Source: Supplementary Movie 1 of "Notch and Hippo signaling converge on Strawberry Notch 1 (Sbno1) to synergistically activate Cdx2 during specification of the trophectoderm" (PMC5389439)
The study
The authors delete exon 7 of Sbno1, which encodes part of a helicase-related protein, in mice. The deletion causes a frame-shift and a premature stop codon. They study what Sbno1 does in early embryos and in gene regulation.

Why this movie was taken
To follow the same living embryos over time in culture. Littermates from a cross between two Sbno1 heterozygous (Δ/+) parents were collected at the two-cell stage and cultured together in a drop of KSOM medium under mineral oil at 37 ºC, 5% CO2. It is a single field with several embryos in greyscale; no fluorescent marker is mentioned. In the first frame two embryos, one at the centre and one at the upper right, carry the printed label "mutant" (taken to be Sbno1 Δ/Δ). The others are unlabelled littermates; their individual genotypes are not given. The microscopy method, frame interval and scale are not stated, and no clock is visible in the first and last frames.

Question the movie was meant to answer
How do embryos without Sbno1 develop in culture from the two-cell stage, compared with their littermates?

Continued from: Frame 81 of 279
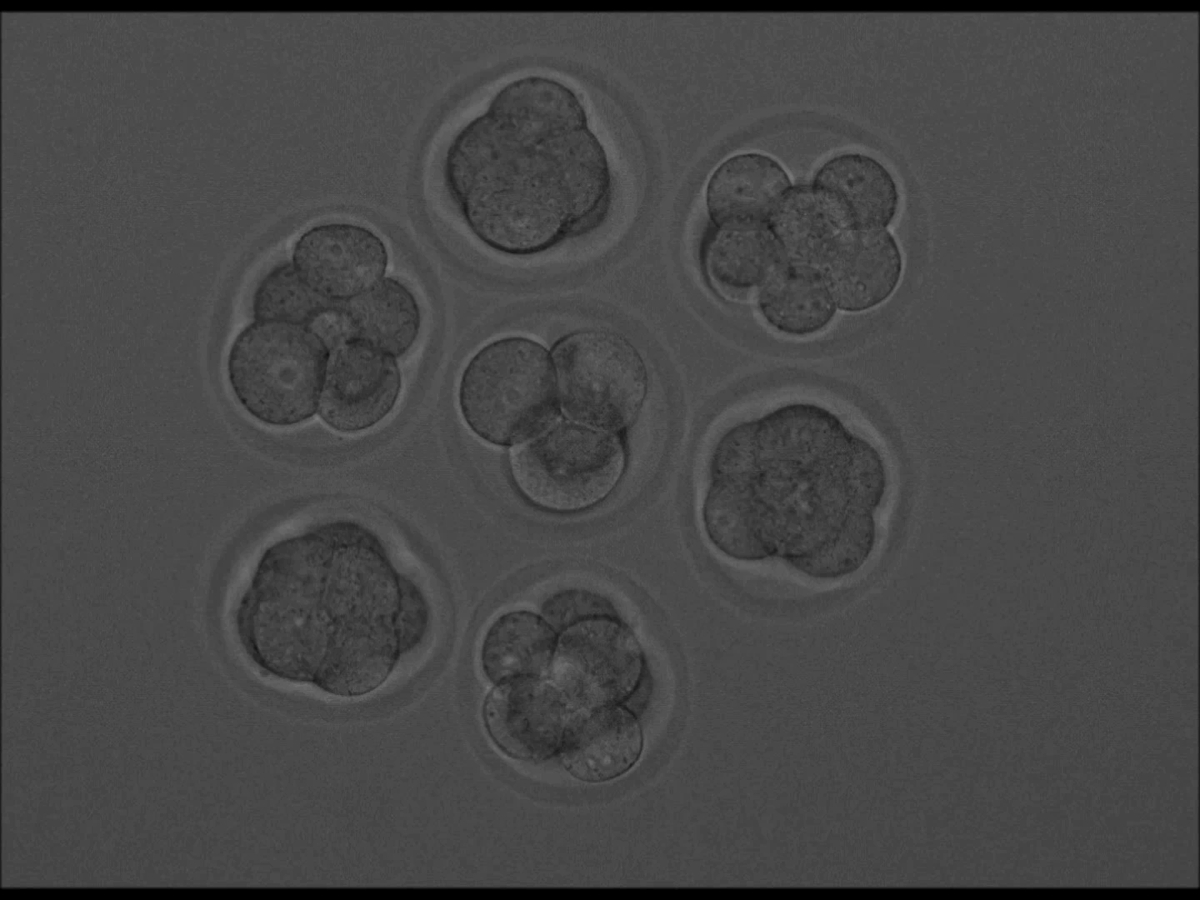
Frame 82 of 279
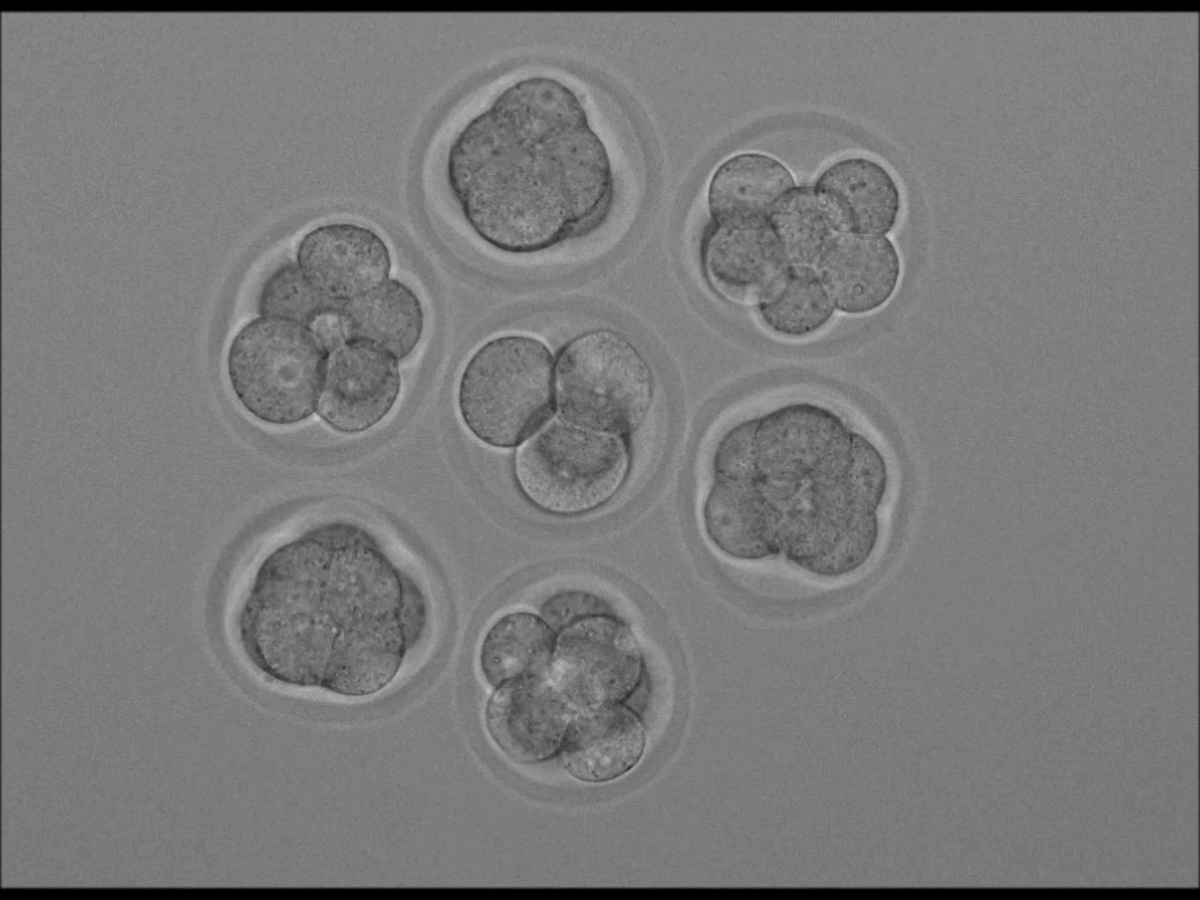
The central mutant is probably starting its third mitosis at last. Its upper-left blastomere still had a faint, ring-like nucleolar body one frame ago, but its cytoplasm is now evenly granular, as expected when nucleoli disassemble and the nuclear envelope breaks down. Exposure alone is unlikely to explain the loss, because nucleolar bodies stay clear in the large undivided cell of the left littermate. A small rotation or focal shift could still hide the body, and no furrow has formed, so a division soon would be the test. The upper-right blastomere keeps a small bright body, so it is probably still in interphase. If this reading holds, the mutant is delayed at four cells rather than arrested.

The lower-left littermate's outline smooths slightly further as compaction continues. The upper-right mutant and the bottom littermate keep rounded blastomeres and deep clefts, so adhesion still does not separate mutant from littermate.

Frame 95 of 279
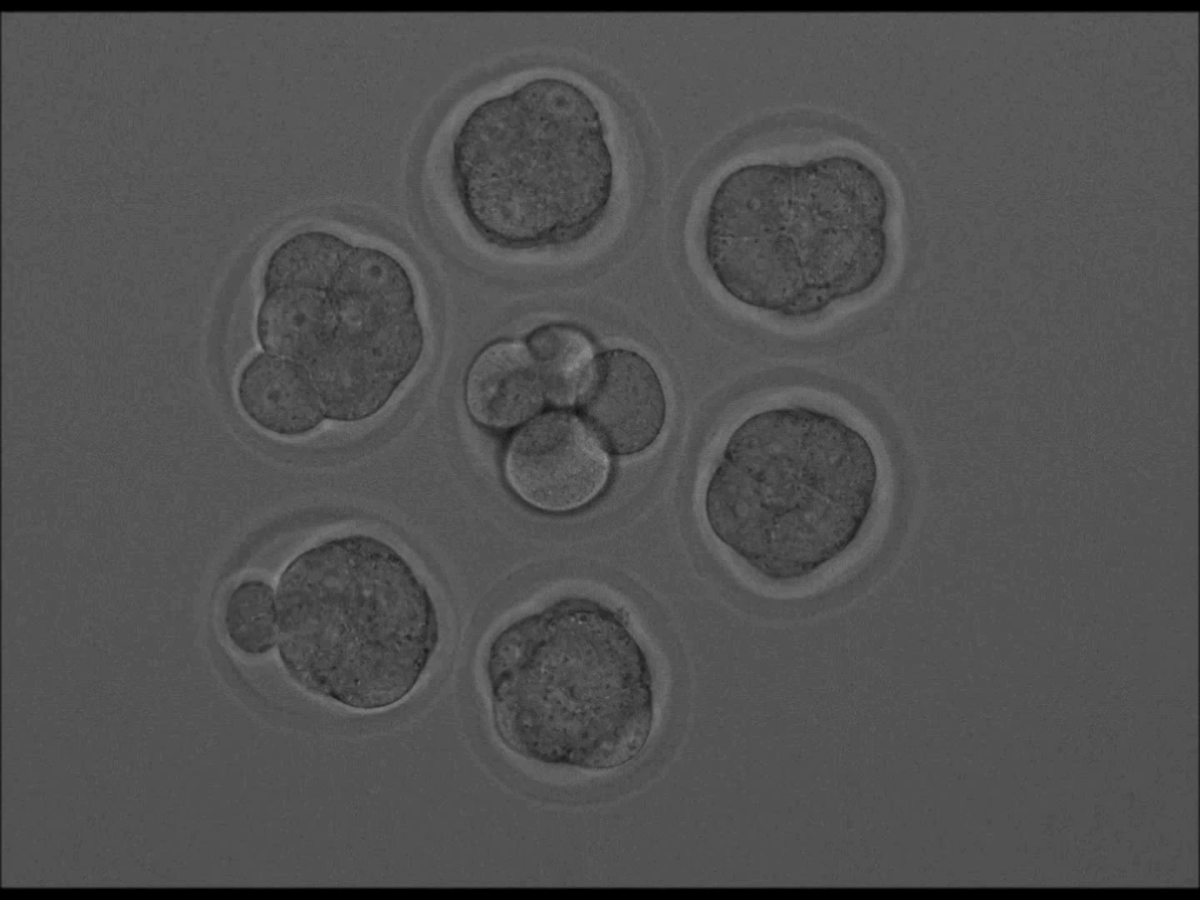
The upper-right mutant is now compacting: its blastomeres have spread along their contacts, filling most clefts and merging separate round cells into a lobed mass. Zygotic Sbno1 is therefore not essential to start compaction, though Sbno1 from the egg may still contribute. The bottom littermate, which divided at about the same time, smooths over the same period.

The central mutant's upper-left blastomere has divided, supporting the earlier mitosis reading and a delay rather than an arrest. Nucleolar bodies soon reappeared in its daughters, consistent with nuclei re-forming. The two large cells still in view are undivided but have probably entered mitosis: the right one lost its nucleolar bodies at about frame 85 and the lower one at about frame 90, and both stay round and evenly granular. The right cell has gone about ten frames without dividing, whereas littermate cells split three to five frames after the same change, so its mitosis may be slow, although a nucleus out of focus would look the same. The embryo is loosely packed while all the others are compacting or compacted.

The left littermate's large blastomere lost its nucleolar body, then split about four frames later; that embryo is now compacting except for one rounded cell.

In the compacted lower-left littermate, a small cell bulged out rapidly and now hangs by a narrow contact. It may be rounding during or after fourth cleavage, or being excluded; later reintegration would favour the first.

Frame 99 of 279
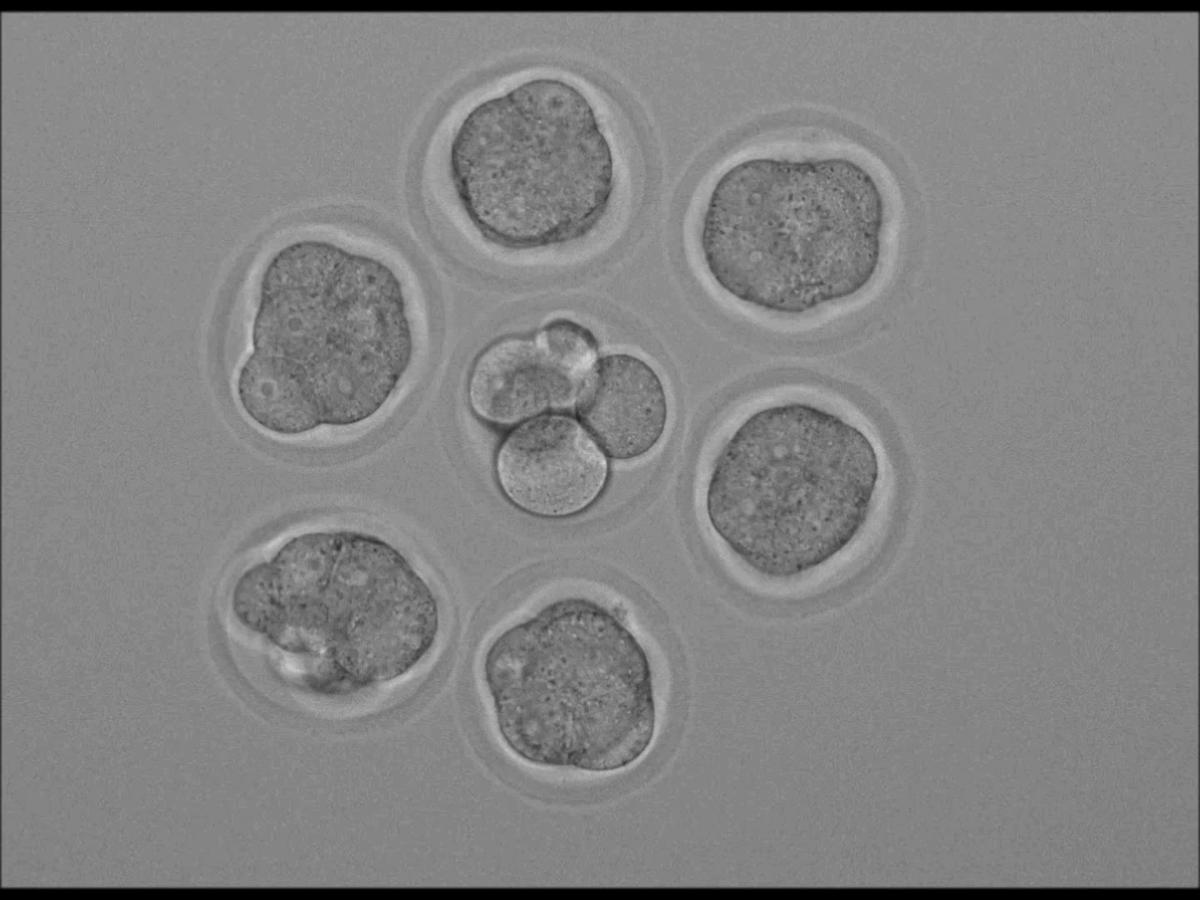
Compaction continues in the upper-right mutant: its internal cell borders fade and its outline becomes smoother, with only shallow notches left. The left littermate does the same, drawing in its outlying rounded cell. That cell's cleft fills as its contact broadens, and a ring-like nucleolar body becomes clear inside it, consistent with an interphase cell spreading onto its neighbours.

In the lower-left littermate, the bulging cell regains a broad contact over about two frames, which favours transient rounding over exclusion. As it reattaches, a second cell rounds out beside it and begins to flatten back, deforming the whole embryo. Successive rounding and re-adhesion probably mark fourth cleavages, when mitotic tension briefly overrides compaction, though no furrow is resolved.

The central mutant remains loosely packed, its two large blastomeres undivided. A small rounded profile emerges from its upper cells; this could be a shifted polar body, a fragment or a small blastomere, so it is not evidence of another division. The two mutants now differ clearly from each other.

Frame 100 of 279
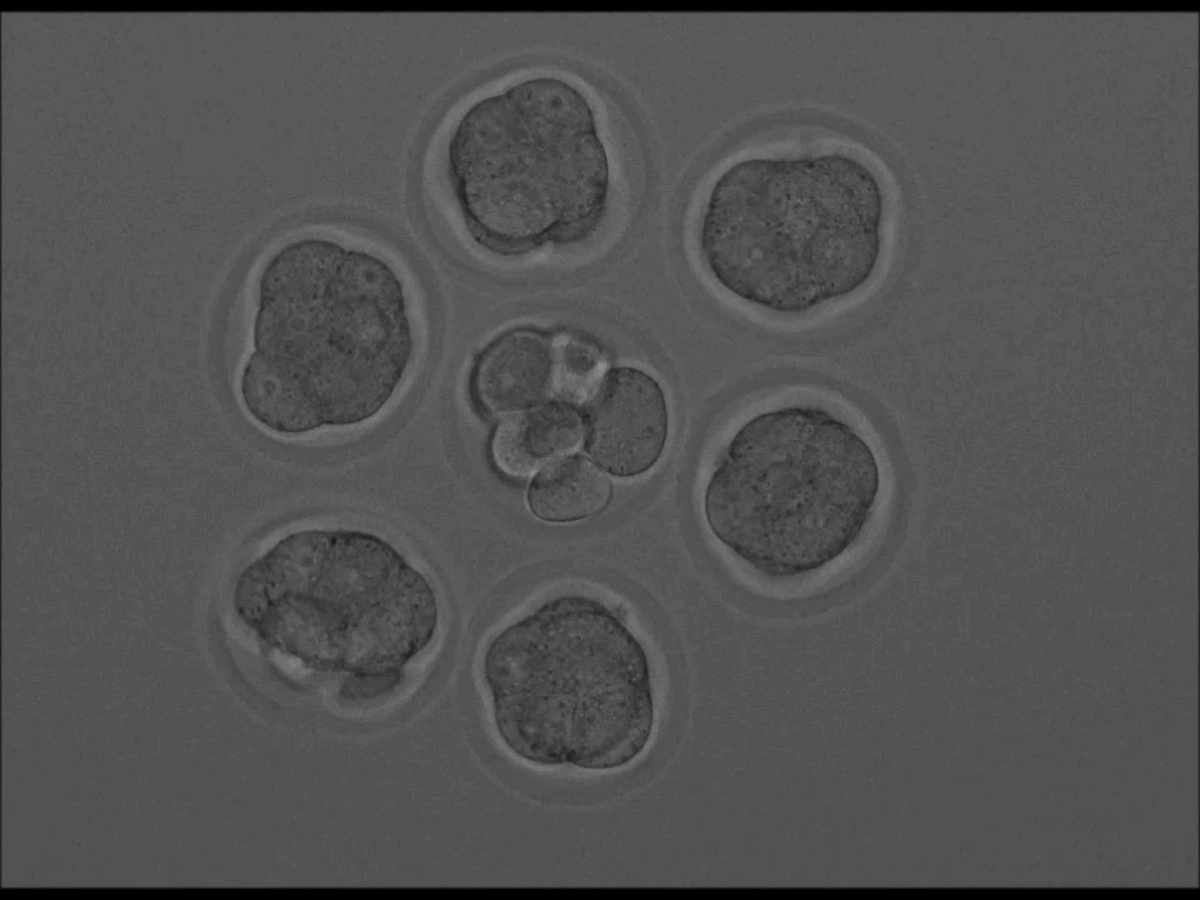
The central mutant's third cleavage resumes: its lower large blastomere has probably divided. One frame ago that cell was smooth, spherical and without a clear nucleolar body, as expected of mitotic rounding. Two smaller overlapping cells now lie in its place, so cytokinesis seems to have finished within one frame interval. The embryo's loosely adherent upper cells shifted at the same time, so some of the overlap could come from rearrangement, but the large cell itself is gone. The right blastomere remains whole, round and evenly granular. It has shown no nucleolar body since well before this division, so it is probably still held in mitosis. This supports a delay rather than an arrest at four cells.

In the compacted top littermate, one cell now stands out with a rounded border and a sharp notch opens beside it, possibly a fourth-cleavage rounding. The lower-left littermate draws its bulging cells into a smoother outline, leaving a small flattened profile at its edge. The upper-right mutant stays compacted, with little change.

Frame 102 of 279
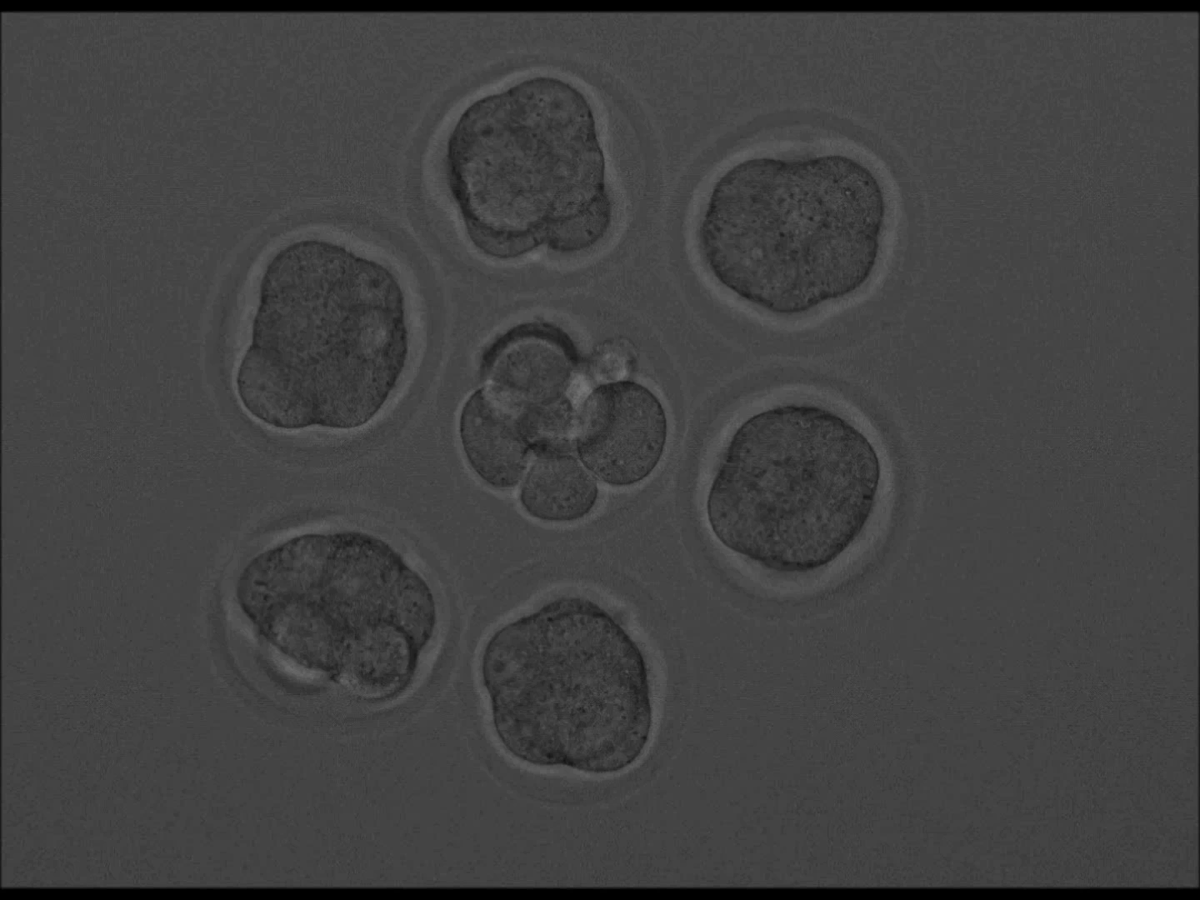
The central mutant's blastomeres are still only loosely adherent, so they rearrange after the recent division instead of compacting. The lower daughters have settled between the left and right cells, each meeting its neighbours along short contacts with deep clefts between. A second rounded outline now overlaps the large right blastomere. That cell may have divided along the viewing axis, but a neighbour sliding over it would look the same, so I would not count a division. The small profile beside it has moved to the embryo's edge and briefly resolved into a cluster of tiny bodies, which favours a polar body or fragments over a blastomere.

In the compacted top littermate, two small cells rounded out on either side of the notch within one frame and then flattened slightly. They are probably sisters from a fourth cleavage, though no furrow was caught. The lower-left littermate's edge profile was likewise replaced by a rounded cell, probably another mitotic or newly divided one. The upper-right mutant stays compacted without visible rounding.

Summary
Mouse embryos partition the egg's cytoplasm by cleavage, adhere tightly as a compacted morula, then seal an outer epithelium that pumps fluid into a blastocoel. Times are frame numbers, because no interval is given; the notes stop at frame 102, but the movie runs to 279. All seven embryos were two-celled at frame 1 and four-celled by frame 46, a littermate finishing last. Nucleolar precursor bodies marked a shared four-cell interphase to frame 53; by frame 55 two littermates were probably entering mitosis, and three had divided by frame 66. The upper-right mutant began its third cleavage at about frame 72, the last two littermates at 76–77 and the central mutant only at 88. Three littermates were compacting by frame 79 and the upper-right mutant by 95. The central mutant was still loose at 102 but had compacted by about 140. The groups then parted. All five unlabelled embryos opened a blastocoel, the first at about 144–154, the others by about 196, and expanded. Both mutants stayed solid, shed fragments (from about frame 194 in the upper-right one and 217 in the central one) and had broken into loose spheres by about 236–250, while littermates remained blastocysts.

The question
Both embryos labelled mutant completed cleavage to at least the morula and compacted, then failed to make a blastocoel and disintegrated; none of the five littermates did. A small pale spot in the central mutant (199–211) never enlarged into a cavity. Zygotic Sbno1 is therefore not strictly required through compaction, though Sbno1 inherited from the egg may cover its loss, and appears to be needed for the morula-to-blastocyst step. With two mutants and littermates whose individual genotypes are not given, the strength of that link rests on more embryos than this field holds. The movie does not show whether cell number, epithelial sealing, fluid pumping or survival fails first.

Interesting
First, both mutants were slow before they failed. One tracked blastomere per embryo took 51 and 53 frames from birth at the second cleavage to its next division in the mutants, against 40–47 in the five littermates. In the central mutant one cell also went about 20 frames without nucleolar bodies before splitting at 104, against three to five frames in cells followed in the littermates, suggesting slow mitosis. The numbers are small and nuclei can leave focus; histone imaging of many genotyped embryos would test it.

Second, embryos lacking the nucleolar protein RBM19 also stall as morulae and then degenerate, and egg-supplied RNA was proposed to mask an earlier need (PMC2627835). Sbno1 might follow the same timetable, although here the mutants compacted well. This is a guess; maternal-zygotic deletion, with staining for cell death and junctions, would test it.

Third, cells bulged from compacted littermates and flattened back within a few frames (93–102), probably because mitotic tension overrides adhesion. I am fairly confident of the rounding, less of mitosis, since no furrow was resolved. Histone and membrane reporters would show whether these cells divide, and whether daughters settle inside or outside.

